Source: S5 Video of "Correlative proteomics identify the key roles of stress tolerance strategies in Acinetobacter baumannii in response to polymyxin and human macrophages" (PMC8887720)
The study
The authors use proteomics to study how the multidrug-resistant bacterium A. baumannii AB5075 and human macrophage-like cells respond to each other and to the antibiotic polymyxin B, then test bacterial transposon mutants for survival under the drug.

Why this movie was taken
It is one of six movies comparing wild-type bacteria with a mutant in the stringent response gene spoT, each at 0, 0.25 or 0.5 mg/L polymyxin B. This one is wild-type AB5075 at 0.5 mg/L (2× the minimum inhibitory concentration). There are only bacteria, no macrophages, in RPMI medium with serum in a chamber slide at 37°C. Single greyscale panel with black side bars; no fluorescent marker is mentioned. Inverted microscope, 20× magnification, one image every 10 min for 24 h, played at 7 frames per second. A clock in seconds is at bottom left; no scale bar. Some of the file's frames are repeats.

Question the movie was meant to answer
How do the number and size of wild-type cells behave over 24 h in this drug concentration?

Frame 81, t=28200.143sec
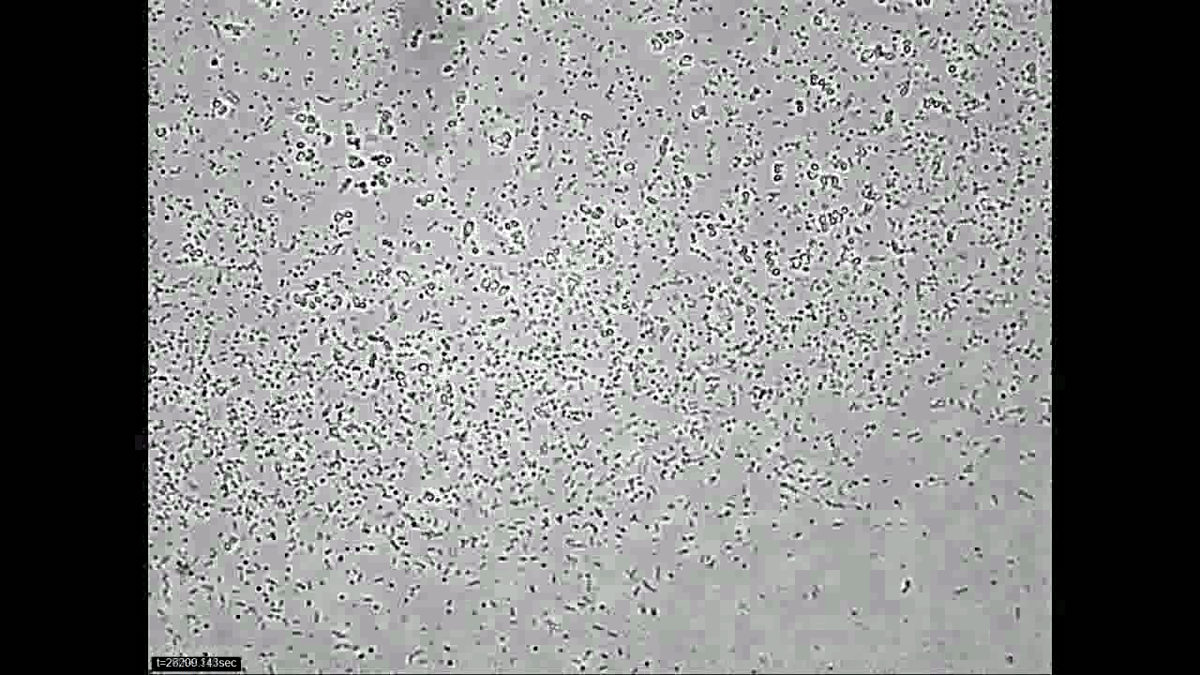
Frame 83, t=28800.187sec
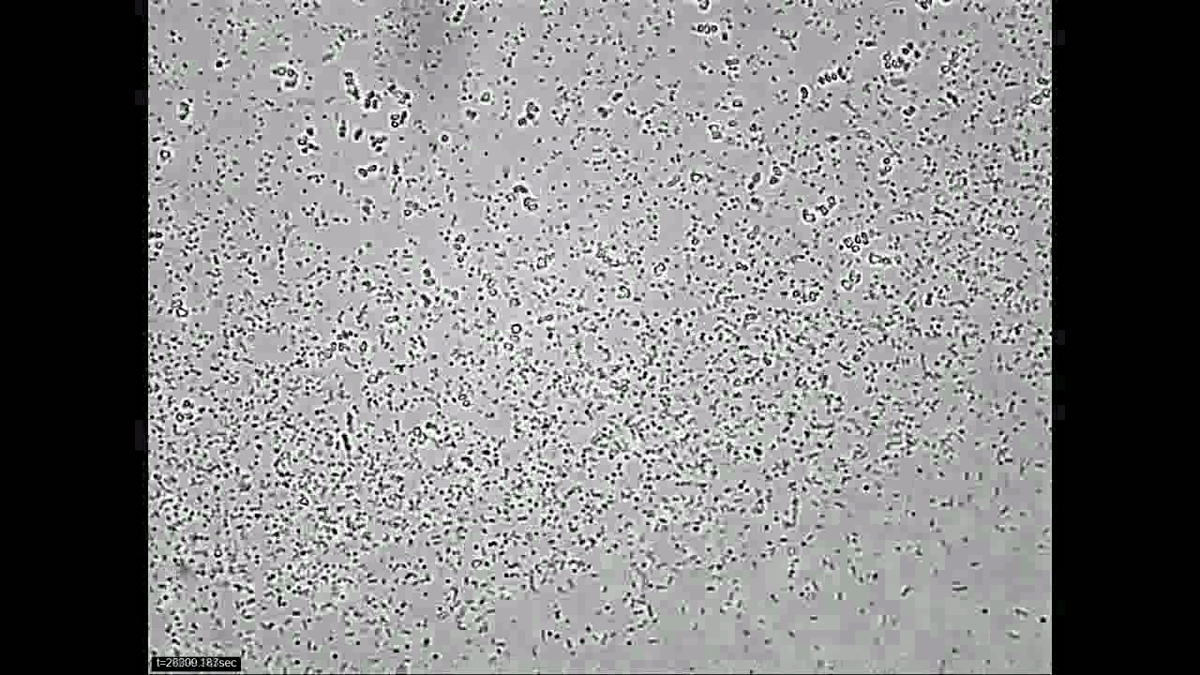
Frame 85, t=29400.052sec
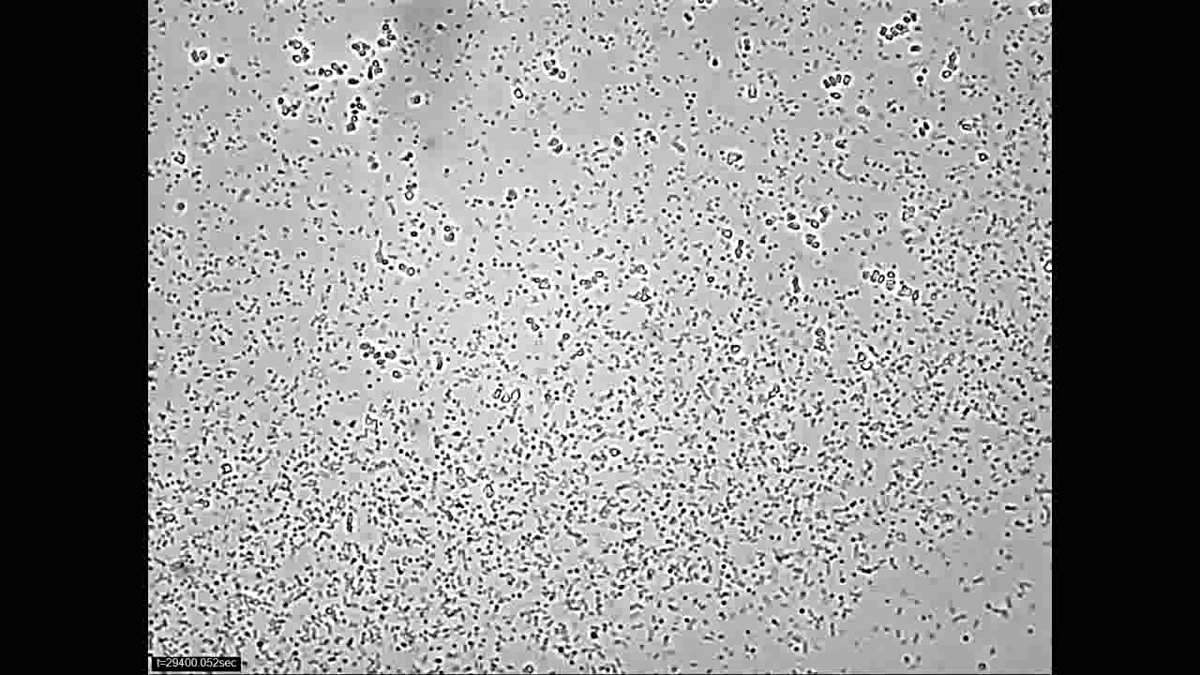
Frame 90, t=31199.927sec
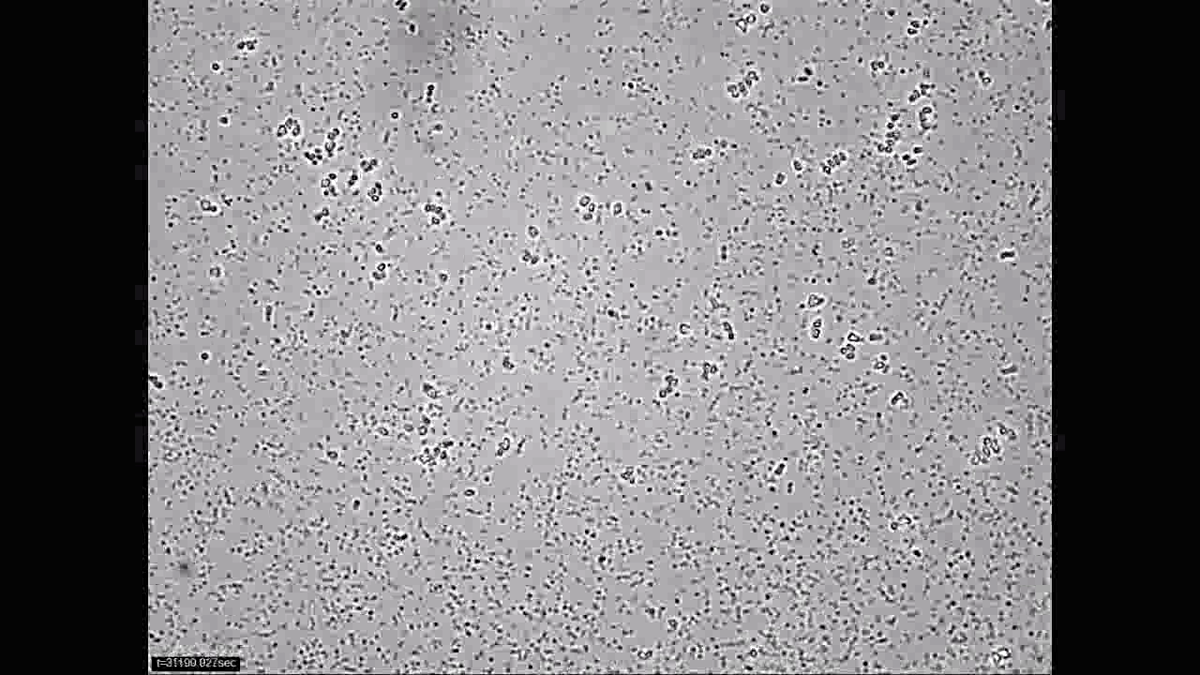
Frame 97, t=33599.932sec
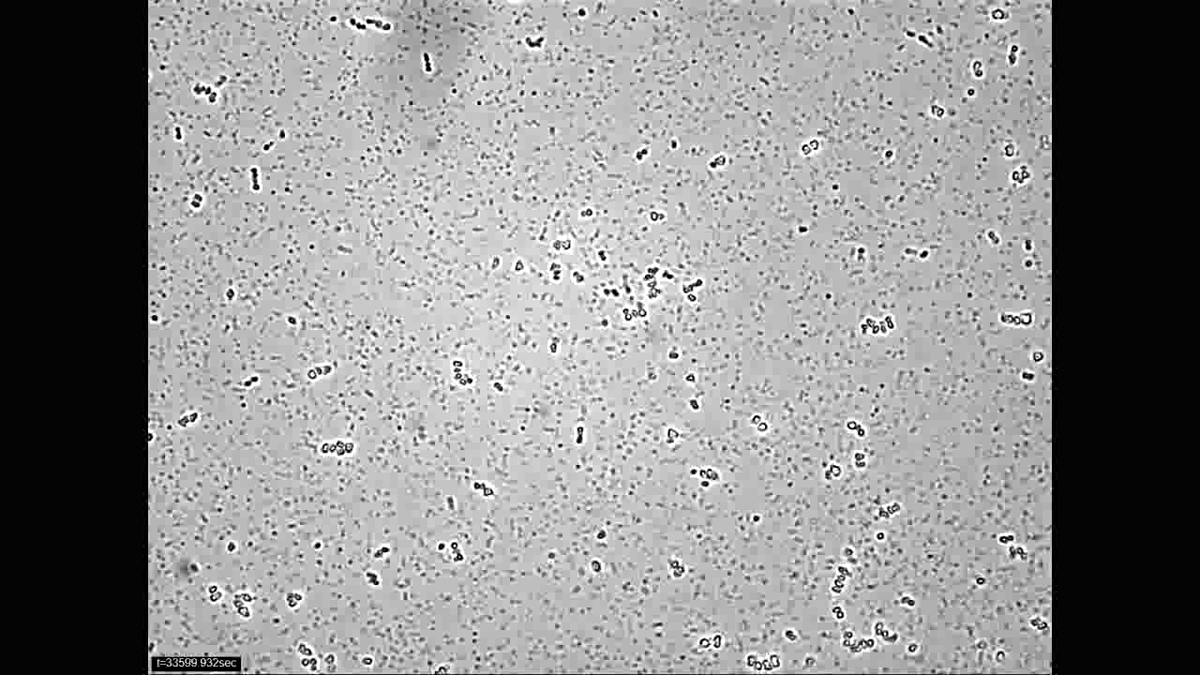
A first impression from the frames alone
The first wave of small cells goes from dark to faint almost together, and a separate set of dark rods then takes over. At frames 81-86 thousands of small cells are dark and crisply outlined. By frames 90-97 they are pale specks across the whole view, while large cells in the same images stay sharp. They remain pale through frames 100-114 as dark rods multiply among them. Focus or compression alone should not spare the large cells, although cells of different thickness could differ in focal height. Inference: the first regrowth may have failed collectively through loss of cytoplasm, starvation or a late drug effect, and a second population then recovered. Regrowth would then be two successive waves, with total count hiding the failure of the first. Replacement of dark small cells by a different, out-of-focus suspended population is the main alternative.

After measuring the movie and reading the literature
Regrowing bacteria turn pale before a second rise
About eight hours into polymyxin treatment, thousands of newly arrived small bacteria lose about half their image darkness within roughly an hour, numbers stall for about three hours and growth then resumes, but bacteria pale in all five comparison movies too, so this does not show that a first wave failed.

The tests that would show a failed first wave (a focus series, viable counts, lineage) cannot be run on this movie, and the one control that could be run went against reading paleness as failure: bacteria also pale in 5 of 5 other movies, including untreated ones.

The observation itself is real in this one field. A crowd of small wild-type A. baumannii fills the view from the top and then turns pale. Median darkness halves from 0.63 at frame 85 (8.2 h) to 0.32 at frame 97 (9.3 h), while specks fall only from 4701 to 4198; 771 are still dark. Large cells beside them do not fade and keep sharp edges. The drop holds between frames that appear freshly coded and at matched local density. The darkness peak slides as one and the average spot weakens without widening, which favours one population changing over a swap. The crowd took about 80 min to cross the view but paled within about 20 min from top to bottom.

The comparison movies limit what this means. At 0.25 mg/L a similar top-down crowd pales from 0.57 to 0.38; untreated wild type and untreated spoT pale as they fill the floor. Treated spoT cells pale without ever crowding, and so do the sparse cells in this movie before regrowth (0.92 to 0.66 by frame 37). Neither drug nor crowd is therefore required, and a slow focus change may contribute. What stands out here is the abrupt step and the recovery: 478 large dark objects at frame 133, against 14 and 8 in the other wild-type movies. Yet faint specks also rise sharply at frames 121-124, so the pale cells are not shown to be dead nor the dark rods to be a separate lineage. Cells could not be followed: shift correlation was at chance in the crowd, though it detects persistence in sparse frames.

I favour a crowd that stops growing and becomes smaller or less dense (about 45%, inferred). A height or focus change is a close rival (about 32%); large cells change from ring-like to solid over the same period. Collective drug failure stands at about 13%.

The source paper's Fig 5 already plots the pause: about 4950 cells at 9 h, 4300-4700 to 12 h, then a jump. The text calls it rapid regrowth and does not discuss the pause or paling. The nearest other work is cytoplasmic shrinkage of E. coli in spent medium. A z-stack and viable counts at 8, 10 and 12 h would decide.

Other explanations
(1) Height or focus change, about 32%. For: paling in all six movies, including sparse fields; large cells look ring-like at frames 78-91 and solid later, and their halo changes, so focus was not strictly constant; small cells are loose, since shift correlation is at chance (0.15 vs null 0.15). Against: no spot widening, large-cell edges stay sharp, and the step is abrupt; but 20x resolution limits these tests.
(2) Collective failure from drug or lysis, with a different subpopulation taking over, about 13%. For: treated spoT cells that never regrow also pale, so drug damage can look like this; count stall; large dark cells take over only here (0 of 5 others). Against: untreated wild type and untreated spoT pale as well; speck count falls only 11%; fainter specks gain about 1800 in 20 min at 121-124, more than one division of 1385 dark specks could supply, though arrival, focus and the detection threshold could add to this.
(3) Replacement by another suspended population, about 8%. Against: unimodal slide and near-constant count. Not excluded, because cells could not be tracked.
(4) Compression or display artefact, about 2%: the fresh-frame comparison argues against it.

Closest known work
Nearest, PMC8887720 (opened): same data; Fig 5 plots the count pause. Left as new: the paling during the pause and the larger dark cells of the second rise, in one field.
PMC9719910 (opened, passages): E. coli switched to spent medium stops growing and its cytoplasm shrinks; closest to the favoured cause. Differs in species, no drug.
PMC13595966 (opened, passages): AB5075 with a fluorescent polymyxin probe; some propidium iodide-positive cells divide. Same species and drug class; differs in lasting 1 h, with no two-step regrowth.
PMC6298785 (opened, passages): E. coli with LL37 peptide splits into a non-growing, peptide-absorbing group and a growing group. Similar two-state idea; no late paling of a regrown crowd.
PMC9022032 (title and abstract opening only): heteroresistance and regrowth under colistin in K. pneumoniae, in bulk.
PMC8536744 (title and abstract opening only): travelling E. coli bands under antibiotics; resembles only the incoming crowd, and those swim by flagella.

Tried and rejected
Tracking specks to ask whether pale ones become dark rods: at chance in dense frames, while the same test scores 0.19-0.29 on sparse frames; fate cannot be followed. Paling as a sign of crowding or of failed regrowth: rejected as specific, because 5 of 5 other movies pale, two of them without a crowd. Compression: argued against by frames 85/97/109/121. Background bias from crowding: argued against by density matching. Blur: spots do not widen, which is not decisive at this resolution. A check used a crop containing black bars; only its frame repeats and brightness resets are used.

